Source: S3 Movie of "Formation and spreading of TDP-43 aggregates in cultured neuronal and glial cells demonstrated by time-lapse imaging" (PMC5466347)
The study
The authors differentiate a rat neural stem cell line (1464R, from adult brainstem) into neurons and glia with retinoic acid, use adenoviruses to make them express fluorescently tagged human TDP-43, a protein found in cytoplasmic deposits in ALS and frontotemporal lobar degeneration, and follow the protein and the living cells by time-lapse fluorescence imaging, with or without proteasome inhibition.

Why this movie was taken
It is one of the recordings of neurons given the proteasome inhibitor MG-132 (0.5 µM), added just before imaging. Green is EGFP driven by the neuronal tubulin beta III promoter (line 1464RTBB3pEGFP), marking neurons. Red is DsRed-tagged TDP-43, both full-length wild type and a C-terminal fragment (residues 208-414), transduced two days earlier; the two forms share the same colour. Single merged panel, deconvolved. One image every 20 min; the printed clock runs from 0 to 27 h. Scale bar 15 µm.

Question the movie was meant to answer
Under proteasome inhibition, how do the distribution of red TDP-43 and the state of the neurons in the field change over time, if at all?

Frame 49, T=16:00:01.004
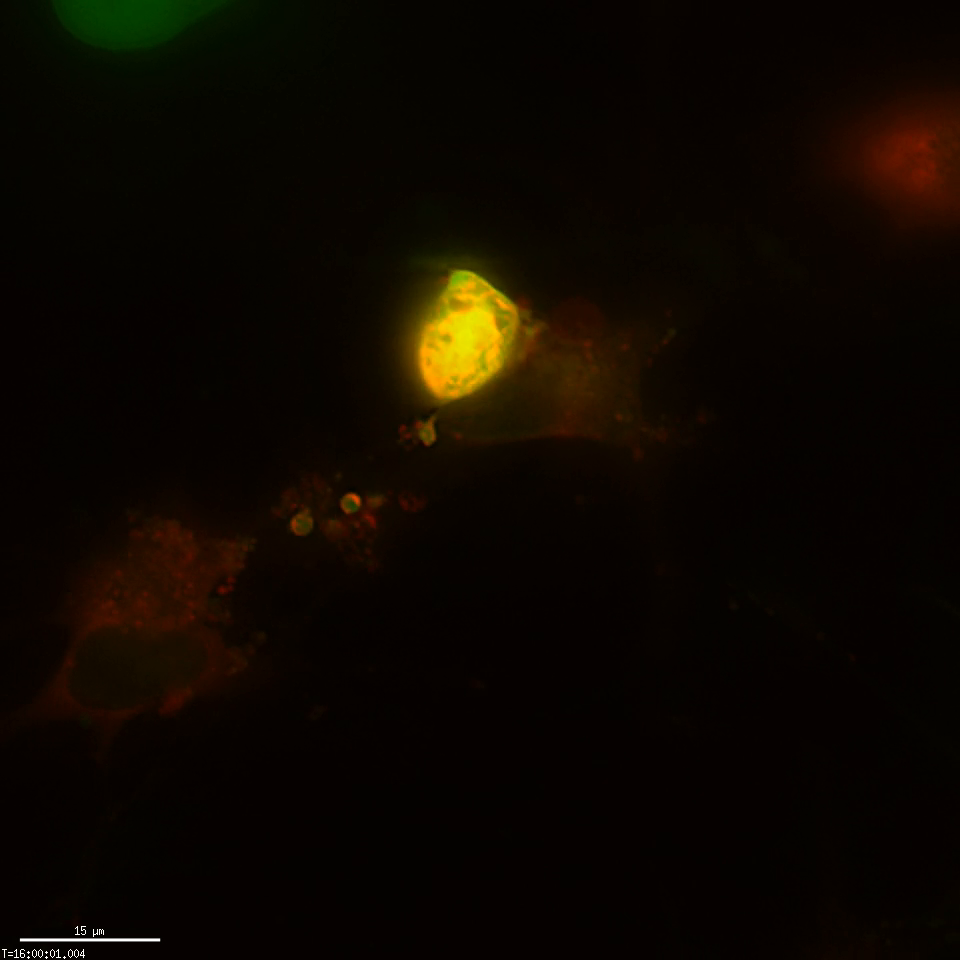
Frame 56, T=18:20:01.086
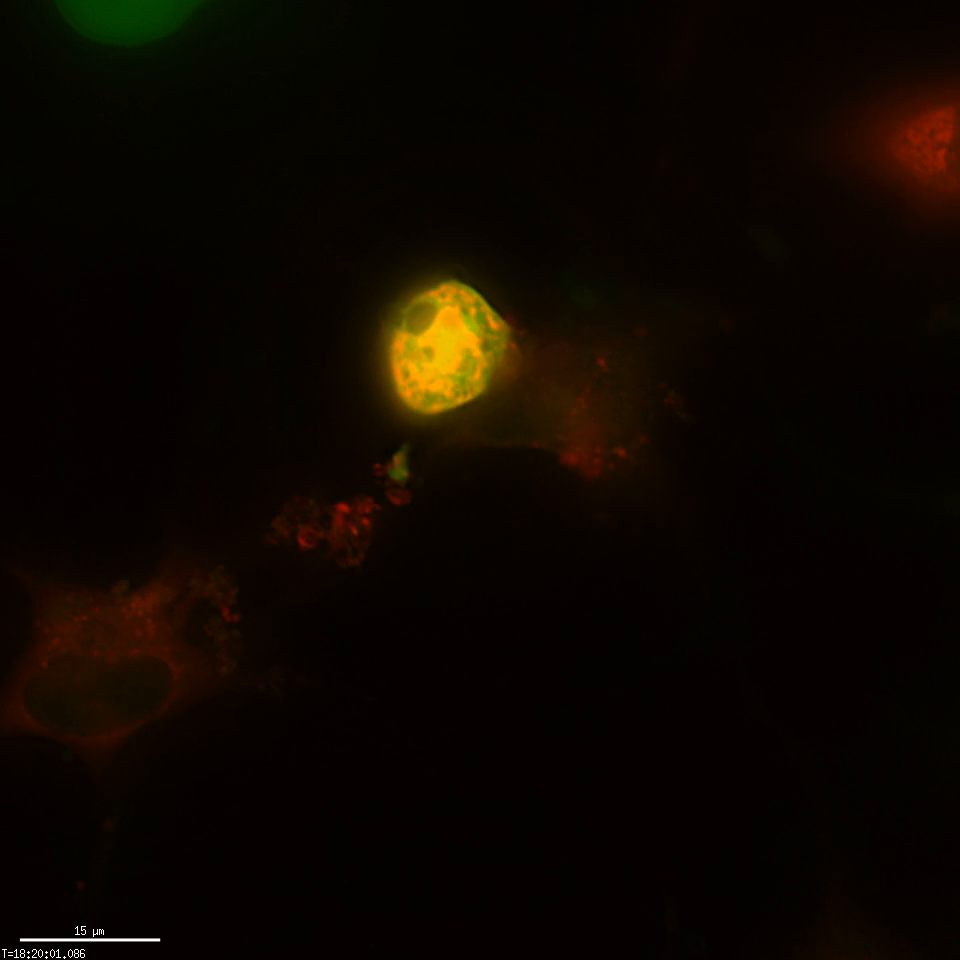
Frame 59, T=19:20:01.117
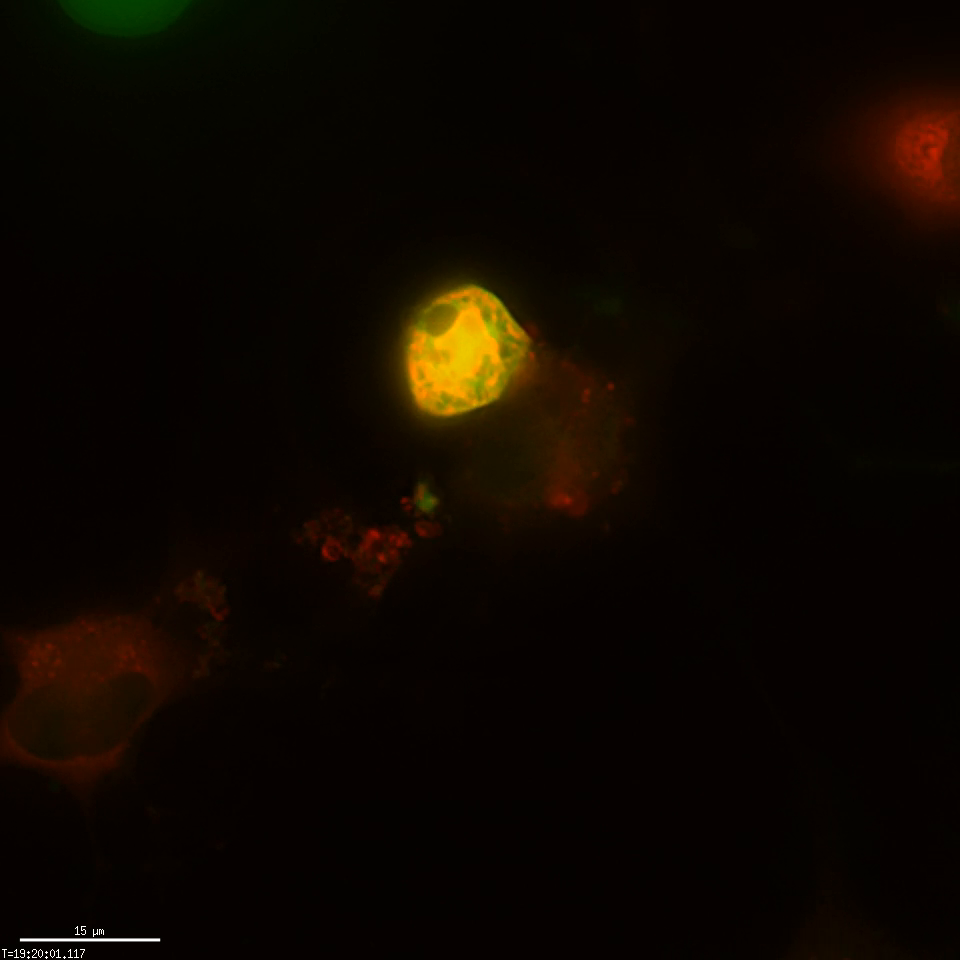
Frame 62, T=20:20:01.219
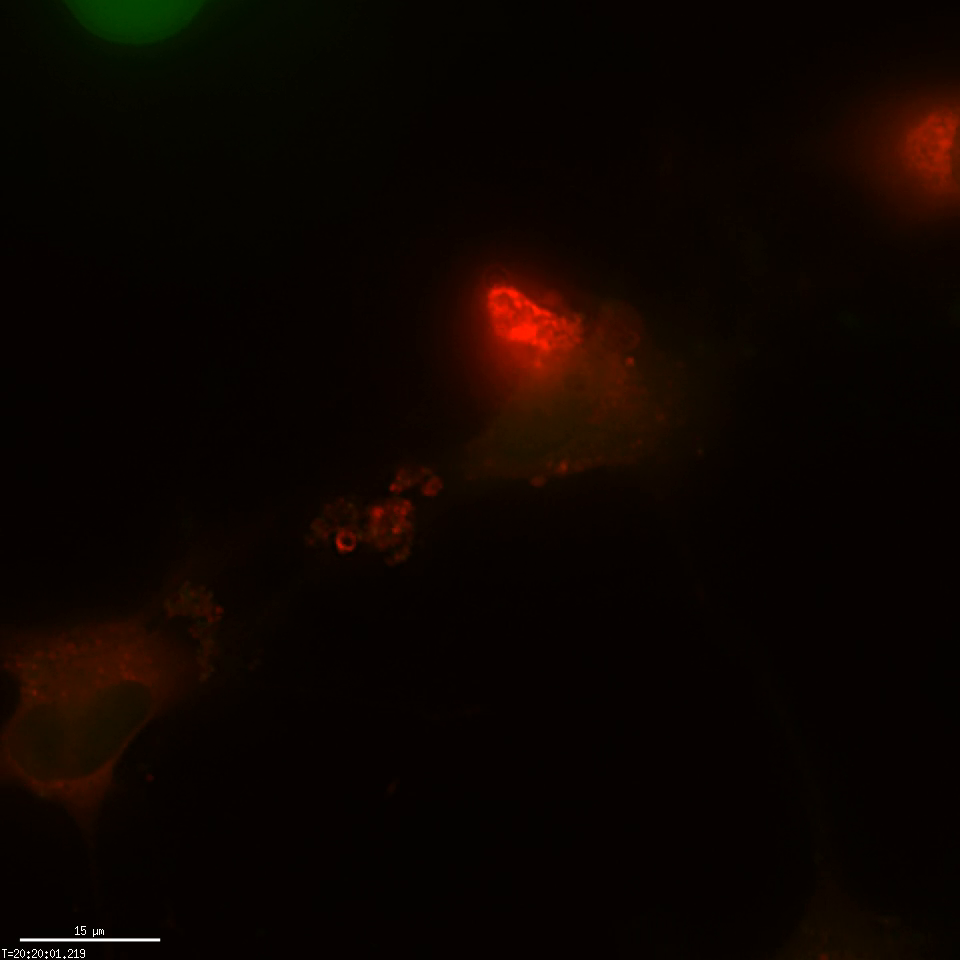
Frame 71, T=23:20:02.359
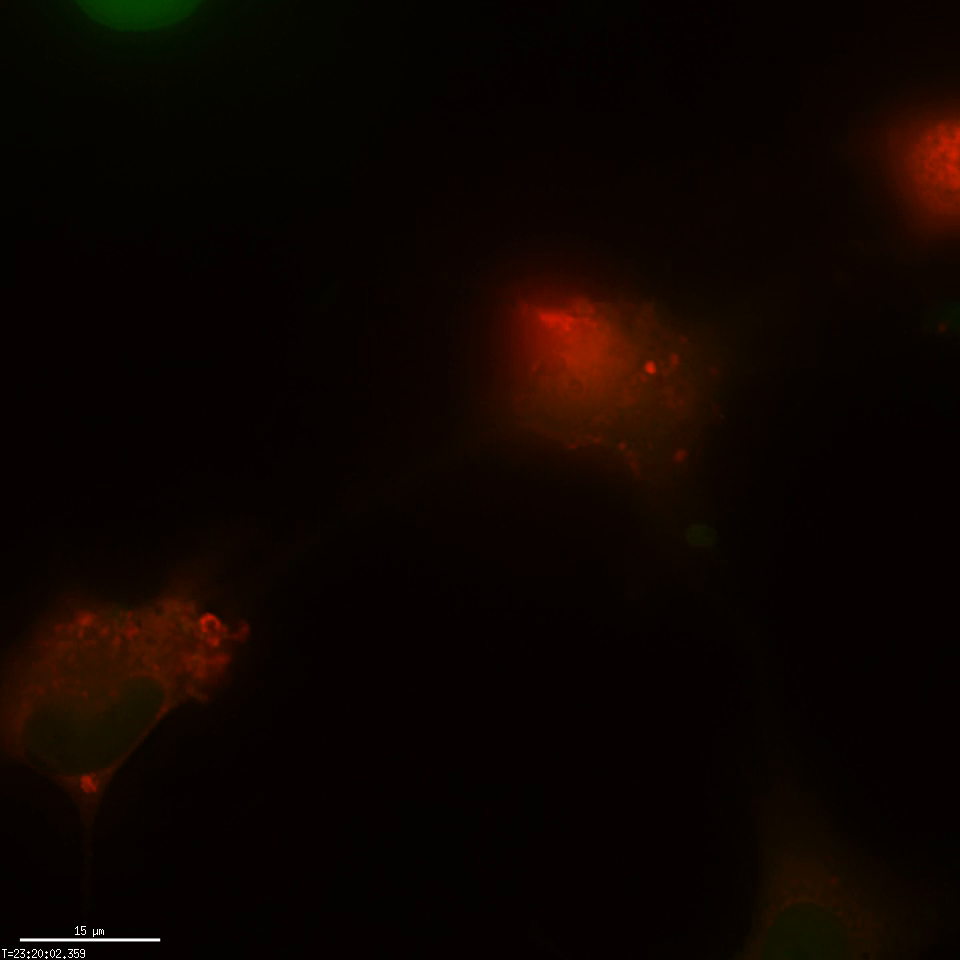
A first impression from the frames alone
TDP-43 survives membrane rupture as a strand network around a bright core after soluble EGFP is lost. Seen: between 19:40 and 20:00 the soma loses nearly all EGFP, while DsRed-TDP-43 stays as clumps and strands around the same core that was brightest before rupture. By 20:20 this skeleton collapses to a wedge. Inference: much of the TDP-43 was already insoluble or bound, in a distributed mesh rather than one round inclusion, so rupture works as a natural extraction assay. Tetramer-forming DsRed or attachment to a collapsed cytoskeleton or nucleus could also retain it.

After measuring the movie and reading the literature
TDP-43 clumps stay when dying neuron leaks
When one dying, drug-treated neuron loses its freely dissolved green protein within 20 minutes, about three quarters of its red TDP-43 signal stays behind as clumps and strands, which fits the authors' own report that TDP-43 deposits outlast the cell as insoluble material.

Not tested first: no dye proves that the membrane opened, no DsRed-alone cell is seen through rupture, no marker shows the nucleus, and nothing measures extractability before the event. The claim below concerns one S3 neuron, with one to two clear cells in each of four sister movies.

The observation is real. Between 19:40 and 20:00 the rounded neuron loses about 85% of its EGFP but keeps 76-82% of displayed DsRed-TDP-43, and 68-77% one frame later, depending on the mask. Both signals were steady before, and reference cells did not change. The core and clumps match only partly across the step (coarse 0.82, fine 0.58), and the soma then deforms to a wedge. The core is clipped, so its loss may be underestimated.

The simplest reading is lysis of a dying cell: soluble EGFP escapes, aggregated or bound TDP-43 stays. Two S2 neurons lose green in place with red nearly unchanged or down about 15%. Other S2 cells are faint or out of focus, and one vanishes in both colours. In the S6 tag swap, DsRed-tagged full-length TDP-43 drains from the nucleus while the EGFP-tagged fragment keeps about 86%. S5 keeps about 80% with EGFP tags, and S4 loses a third of EGFP-WT while clipped DsRed-CTF stays. DsRed alone therefore does not explain retention in these cells, though acid quenching in an engulfed cell is not fully excluded for S3.

The stronger claim, a distributed insoluble mesh, is only partly supported. Clumping appears in frames 42-44, after blebbing and rounding and six hours before EGFP loss. Part of the texture is shared with soluble EGFP, and red loss is not graded by brightness, so voids and organelles may mould the pattern. The core may be condensed nucleus.

The source paper already gives the main result. It says EGFP disperses at collapse and DsRed aggregates remain insoluble for over 30 h, prints this cell at 14:00 and 20:00 in Fig 4d, controls for the tag in S4 Fig, and shows granular red left across the body of glia after EGFP loss in Fig 7. Fig 3 gives the biochemical insolubility. Elsewhere, FRAP showed TDP-43 that looks diffuse yet is immobile (PMC3953816). What is left is a retained fraction, a strand description and an onset time from one cell, so I score it low.

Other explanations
1. DsRed tetramerisation or precipitation as main cause, about 10%. Against: S6 nuclear DsRed-WT leaks, and S5 and S6 retain EGFP-tagged protein. For: S4 loses EGFP-WT while keeping DsRed-CTF, where tag and protein form are confounded; no DsRed-alone rupture was available.
2. EGFP acid quenching in an engulfed intact cell, about 12%. For: the wedge ends on or in a neighbour; acid sensitivity of EGFP over DsRed is established knowledge; nearby shed blebs turn from yellow to red. Against: about a quarter of red goes in the same step and the texture changes at once. Not tested by dye.
3. Red held by condensed nucleus, chromatin or collapsed cytoskeleton, about 30% as a contributor. For: the bright core follows a smooth central body at frames 40-41. Against: in S6 nuclear DsRed-WT leaked, 1 cell. No nuclear marker in S3.
4. Dead-cell red autofluorescence, below 5%. Red was bright before the step and does not rise.
5. Imaging artefact, below 2% for the green loss (references stable). Clipping and defocus do affect red amounts, especially from frame 62 on.

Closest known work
PMC5466347 (source, opened): nearest. Same event and same cell; EGFP disperses, DsRed-TDP-43 remains as insoluble material. Left as new: a per-cell retained fraction, the onset time of clumping and the strand description, from one cell.
PMC3953816 (opened, passages): FRAP of EGFP-TDP-43 dNLS in SH-SY5Y cells, 2.7% mobile inside aggregates; mobile fraction of diffuse protein 69% in controls, 64% with MG132 and no aggregate, 48% with an aggregate; it proposes visually diffuse, insoluble, immobile microaggregates. Same idea of a distributed non-extractable pool; differs in method and has no rupture readout in the passages read.
PMC3146516 (not opened, abstract opening only): MG-132 causes TDP-43 cytoplasmic accumulation and aggregation in primary neurons.
PMC8524651 (not opened, abstract opening only): flow cytometry of detergent-insoluble GFP-ataxin-3, a deliberate lysis assay.
PMC8720079 (not opened, abstract opening only): membrane permeabilisation in apoptosis-driven secondary necrosis.

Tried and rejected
Rigid registration of 60->61 gave fine-texture correlation 0.11; an affine fit gave 0.58. Even so the texture match is partial.
Automatic searches for green drops mostly found moving cells: of 44 flagged places in S2, most lose red together with green because the cell or field moves. They are not a valid count of ruptures and I did not use them as one; only in-place cells checked by eye are counted.
S2 lower-right cell disappearing in both colours (frames 214-217) could be detachment, drift out of frame or true loss of all TDP-43; left unclassified and not counted in support.
S1 as negative control: a yellow ball at frame 118 is followed by dim red and orange bodies and a red body by 129-131. If it is the same cell, red remains without MG-132, which would speak against a drug-specific effect. Identity and focus prevent a decision.
The five literature searches (34-36 include six in all) found no other report of rupture as a TDP-43 extraction readout; this is a limited search.

